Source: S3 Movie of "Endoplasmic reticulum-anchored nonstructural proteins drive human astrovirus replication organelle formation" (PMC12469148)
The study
The authors infect cultured human and monkey cell lines with human astrovirus 1 (HAstV1), follow the endoplasmic reticulum (ER) by light and electron microscopy, and test what individual viral nonstructural proteins do to it.

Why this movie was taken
It is a closer view of one cell from a longer time-lapse of infected cells (MOI 3). The cells are Huh7 human hepatoma cells carrying mCherry-KDEL, a fluorescent protein in the ER lumen, shown in gray. Cyan outlines were added by the authors to mark segmented ER signal; they are not a second fluorescent marker. Live epifluorescence, 40x air objective, one image every 20 min. This excerpt is stated to run from 14:20 to 18:00 (h:min) after infection; the file has 13 frames, one more than that interval would give, so exact frame times are slightly uncertain. Single panel, with no clock or scale bar visible in the frames checked.

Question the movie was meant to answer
Does the distribution of the ER signal in an infected cell change over these hours, and if so, how and where?

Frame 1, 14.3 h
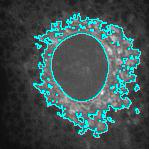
This Huh7 cell's bright perinuclear endoplasmic reticulum (ER) still runs all the way around the nucleus, with no single dominant mass, but its texture is already coarse. The ER is one continuous membrane system: the nuclear envelope joins perinuclear sheets, which grade into tubules that microtubules and membrane-shaping proteins hold out toward the cell edge. It folds secretory proteins, makes lipids and stores calcium. The KDEL tag keeps mCherry in the lumen by retrieving escaped protein from the Golgi, so the signal reports where lumen is abundant, not the membrane itself or the virus.

HAstV1 is a positive-strand RNA virus. Such viruses copy their genomes on remodelled host membranes, and in other work astrovirus double-stranded RNA, which marks replication sites, lies with ER close to the nucleus (PMC11271882). The movie asks whether infection redistributes this organelle.

At about 14 h, mCherry-KDEL forms a mottled ring, about 4 µm wide along one flank and 10 µm on the other, with a small bright focus beside the nuclear envelope. The outline bounds only this bright ER and is not the cell edge: a dim ER network continues well beyond it. The wider view of this same cell shows fine-grained, nearly symmetrical ER until about 13 h, so the clumping is new. One-sided brightness alone says little, because a mock-treated cell also shows it, but its ER stays fine-grained.

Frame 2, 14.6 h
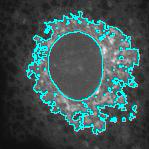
The bright perinuclear ER widens on both flanks in this step, so it becomes no more lopsided. The nucleus moved about 1.4 µm toward the narrow flank while the outer limit of the broad flank barely moved, so the ER-filled space there grew from about 10 to 11 µm. The narrow flank nevertheless thickened from about 4 to 7 µm, because its mCherry-KDEL-rich margin reached outward beyond its former limit. An ER mass on the broad flank pushing the nucleus would be expected to squeeze that side, so ordinary motor and actin forces on the nucleus are the simpler guess.

The new margin on the narrow flank is broken up, with a notch at its upper end. In other cells, ER tubules extend, retract and fuse within seconds to minutes, so each frame samples a rearranged network. Dim lumen crossing the segmentation threshold would look the same, and average brightness hardly changed on either flank. This is therefore neither ER fragmentation nor a clear step in redistribution.

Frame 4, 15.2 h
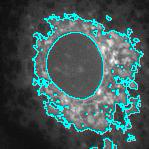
The ER is becoming more lopsided, with more lumen gathering on the broad flank, where mean mCherry-KDEL signal rose about 10% since 14.6 h while the narrow flank stayed level. There it forms a cluster of bright patches separated by dim gaps, already present by 14.9 h and still there at 15.2 h. The nuclear background did not change, which argues against a general gain in brightness, though refocusing or local thickening of the cell could contribute. In other cells soluble lumenal proteins spread through connected ER within minutes, so a lasting bright patch probably means more ER volume packed there, as sheets or convoluted tubules. Virus-driven membrane remodelling could do this, but the frames cannot resolve membranes or show the virus.

Below the nucleus, bright ER has spread into much of the former cleft, leaving an enclosed gap, and the outlined ER as a whole covers more area. The opposite flank has drawn back in from about 7 to 5 µm, close to its width at 14.3 h, so this is mainly the undoing of its brief outward spread. Its broken-up signal is mostly continuous again, supporting network turnover or threshold effects over fragmentation.

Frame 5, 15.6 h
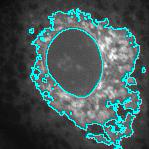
The ER keeps its lopsided arrangement, and the packed region on the broad flank looks increasingly like a lasting structure. Its bright mCherry-KDEL patches have persisted since 14.9 h, now as a tighter, rounded cluster with dim centres, and they are brighter still while the nuclear background stays the same. A second bright group lies near the nucleus's lower end, with a narrow strip of dimmer ER between the two along the envelope. Stable local packing of ER probably explains this better than passing tubule movement. The dim centres could be lumen-poor spaces occupied by other organelles or by remodelled membranes; widefield imaging cannot tell which.

Below the nucleus, many small gaps have closed, and previously detached peripheral islands now join the main signal around a new enclosed gap. The ER has probably extended or thickened there, although dim lumen crossing the threshold would look similar. The narrow flank still carries about as much signal as before, so the ER has not emptied from that side. The nucleus looks slightly more tapered at its lower end, a change too small and too brief to assign to pressure, pulling or rotation.

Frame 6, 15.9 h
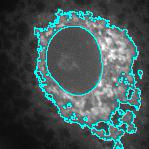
The ER still concentrates its lumen on the broad flank, but the packing within it keeps changing. The bright mCherry-KDEL patches of the upper group now sprawl from the nuclear envelope toward the outer margin of the dense ER, and the rounded cluster with dim centres is less distinct. ER enrichment in this region is therefore lasting, while its finer arrangement is not.

Just below the nucleus, the ER now shows broad dim areas divided by a bright strand. Lumen may have shifted aside as organelles or remodelled membranes moved in, though a focus change could also alter this texture. Farther out, the outer ER forms lobes around several gaps, one of which now opens to the outside, so the filling-in suggested at 15.6 h was at least partly temporary.

The narrow flank has begun to lose lumen as well as width: its signal fell about 7% and its lower part drew in, without the nucleus moving toward it. Loss there now accompanies gain on the other side. The nucleus's lower end looks rounder again, so its slight taper was not held from one frame to the next.

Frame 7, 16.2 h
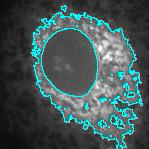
The nucleus and the packed ER beside it have moved together toward the narrow flank, by about 1.5 and 1 µm, while the outer margin of the lower broad flank did not follow. Shared movement suggests the bright mCherry-KDEL patches are mechanically coupled to the nucleus, probably through continuous membrane and shared cytoskeleton. The narrow flank's margin moved outward only in places and by less than the nucleus, so the nucleus now crowds that flank, which thinned from about 4 to 3 µm, lost more signal and is nearly pinched through at one point. Whether ER mass pushes the nucleus or the cytoskeleton pulls it is not shown. The nucleus's lower end is tapered again, so its shape fluctuates.

Below the nucleus, ER has mostly refilled the dim areas of 15.9 h, and streaks of lumen run roughly along the envelope, perhaps as sheets or bundled tubules; the bright strand between the dim areas remains. Those areas were therefore largely temporary, not lasting ER-free compartments. Farther out, separate lobes have merged around smaller gaps, with one cleft still open. Enrichment on the broad flank outlasts this local turnover, but its viral cause remains unproven.

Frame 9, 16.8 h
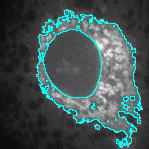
The ER-rich territory on the broad flank fills in, with bright mCherry-KDEL patches now spread through most of its width and several gaps near its outer edge closed. ER has probably spread or thickened into those spaces, although slight refocusing could contribute. It is not one uniform band: the brightest ER is still an upper group beside the envelope and a lower group near the nucleus's lower end, with the dimmer strip between them. The territory has not widened, because the nucleus moved about 1 µm back toward this flank while its outer limit held.

The narrow flank did not widen as the nucleus withdrew. It stayed under 3 µm and slightly dimmer than at 16.2 h, its margin following the nucleus inward, so its ER is retracting or draining and was not simply squeezed by the nucleus.

Below the nucleus, outer ER nearly split into lobes at 16.5 h, then rejoined by 16.8 h around a reopened cleft. The lower margin has drawn inward in places, suggesting some retraction of thin outer ER. In contrast, a curved bright strand near the envelope persists through all three frames, probably a sheet edge or tubule bundle, even as a dim gap opens beside it. Perinuclear ER is thus steadier here than the outer ER.

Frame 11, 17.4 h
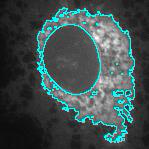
The ER is still concentrated on the broad flank, but the dimmer zone between its two densest groups has widened. mCherry-KDEL signal beside the middle of the nucleus fell by about a fifth from 16.8 h, while the upper group beside the envelope held its brightness and the lower group dimmed only slightly. The dim zone now contains small gaps. Lumen probably redistributed between neighbouring ER domains, perhaps around other organelles. Defocus alone would not dim one zone and spare its neighbour.

The narrow flank has continued to lose ER. It is now about 2 µm wide and its mean signal is nearly a third below that of 15.2 h, so the organelle is more one-sided than at any earlier point.

The nucleus regained a rounder lower end. It and the upper ER margin shifted together by about 1 µm, no more than neighbouring cells did, so this shift need not reflect forces inside this cell. The outer lower margin drew inward by a similar amount relative to the nucleus and its cleft narrowed, which retraction of thin outer ER would explain and ER growth would not. The curved strand near the nucleus persists, though fainter.

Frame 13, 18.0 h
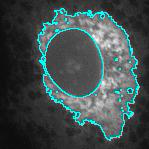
The ER has refilled its lower outer region while keeping its densest packing beside the nucleus. The thin hooked strand below the main ER mass thickened by 17.7 h, then became a broad tapering lobe by 18.0 h as the adjoining cleft filled. Its tip did not advance, so ER probably spread or thickened within existing cytoplasm; dim lumen crossing the threshold could exaggerate this. The retraction inferred at 17.4 h was therefore at least partly reversible. Gaps near the outer edge shrank too.

Two mCherry-KDEL-rich domains persist, beside the upper nuclear envelope and near the nucleus's lower end, with the dimmer zone still between them. The nucleus edged back toward the broad flank, and the narrow flank is under 2 µm wide and pinched almost to the envelope midway. Its brightness has stopped falling, and dim ER still extends beyond it.

Over these hours, broad-flank signal came to exceed narrow-flank signal about 2.4-fold, from 1.3-fold. A mock-treated cell at similar times is also one-sided, about 1.8-fold, but keeps that ratio nearly steady and stays fine-grained. The coarse packing and growing asymmetry therefore fit virus-driven reorganisation, though no viral marker confirms the cause.

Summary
The ER is one connected membrane system, continuous with the nuclear envelope, that folds secretory proteins, makes lipids and stores calcium. In other work, astrovirus replication sites lie with perinuclear ER (PMC11271882); here mCherry-KDEL reports only where ER lumen is abundant. The outline bounds the bright perinuclear ER, not the cell: dim ER extends well beyond it.

At 14.3 h the coarse, mottled ER ringed the nucleus, somewhat broader on one flank. Both flanks widened briefly at 14.6 h. Lumen-rich patches then gathered on the broad flank, whose mean signal rose about 28% by 15.9 h and then levelled off. From 15.6 h they lay in two groups, beside the upper envelope and near the nucleus's lower end; the dimmer zone between them widened by 17.4 h. The opposite flank narrowed from about 5 to 2 µm between 15.2 and 17.4 h and lost nearly a third of its signal, and did not recover when the nucleus moved back. Outer ER opened gaps, retracted and refilled, ending as a broad lobe. Lasting one-sided enrichment thus coexisted with rapid local turnover, probably because ER packed more densely there, although cell thickness and focus may contribute. Times are approximate: matching the wider movie's clock puts the last frame at 18:20.

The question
Yes, ER signal changes distribution: it becomes concentrated on one side of the nucleus. The 14.3 h frame shows a weakly uneven ring (broad flank about 1.3 times the narrow one); 15.2 and 15.9 h show bright patches on the broad flank; 16.2 and 16.8 h show the narrow flank thinning and staying thin; and 17.4 and 18.0 h show two dense domains opposite a flank under about 2 µm wide (ratio about 2.4). Much of a ring remains. This excerpt misses the start: in the wider movie the same cell's ER is fine-grained and symmetrical at about 12.7 h and clumps by about 13.7 h, and a second cell there also becomes coarse and one-sided. A mock-treated cell is one-sided too, at a ratio of about 1.7 to 2.0 that changes little, but its ER stays fine-grained. Asymmetry alone is therefore not a sign of infection; new coarse packing and growing asymmetry fit it better. With few cells and no viral marker the cause is not proven, and new ER cannot be told from redistributed ER.

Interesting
1. A bright focus sits beside the nucleus's lower end in every frame from 14.3 to 15.9 h, and a curved strand near there can be followed from 15.9 to 18.0 h, beside the lower dense domain. They could be stable ER–envelope junctions that seed packing. Confidence is low, since it is uncertain whether focus and strand are related. Faster confocal imaging followed by correlative electron microscopy would test this.

2. The dense domains surround small dim spaces, and the dimmer zone between them widens at 17.1–18.0 h. These could hold Golgi, centrosome, lipid droplets, mitochondria or viral membranes. The dim zone is fairly certain, its contents unknown. Organelle markers with labelling of double-stranded RNA or viral protein would identify them.

3. The ER thins on the flank toward which the nucleus shifted at 16.2 h, yet stays thin when the nucleus moves back. Simple squeezing is therefore unlikely to be the whole cause; ER retraction or transport along polarised microtubules is a guess. Microtubule or dynein disruption, compared in infected and mock-treated cells, would test it.

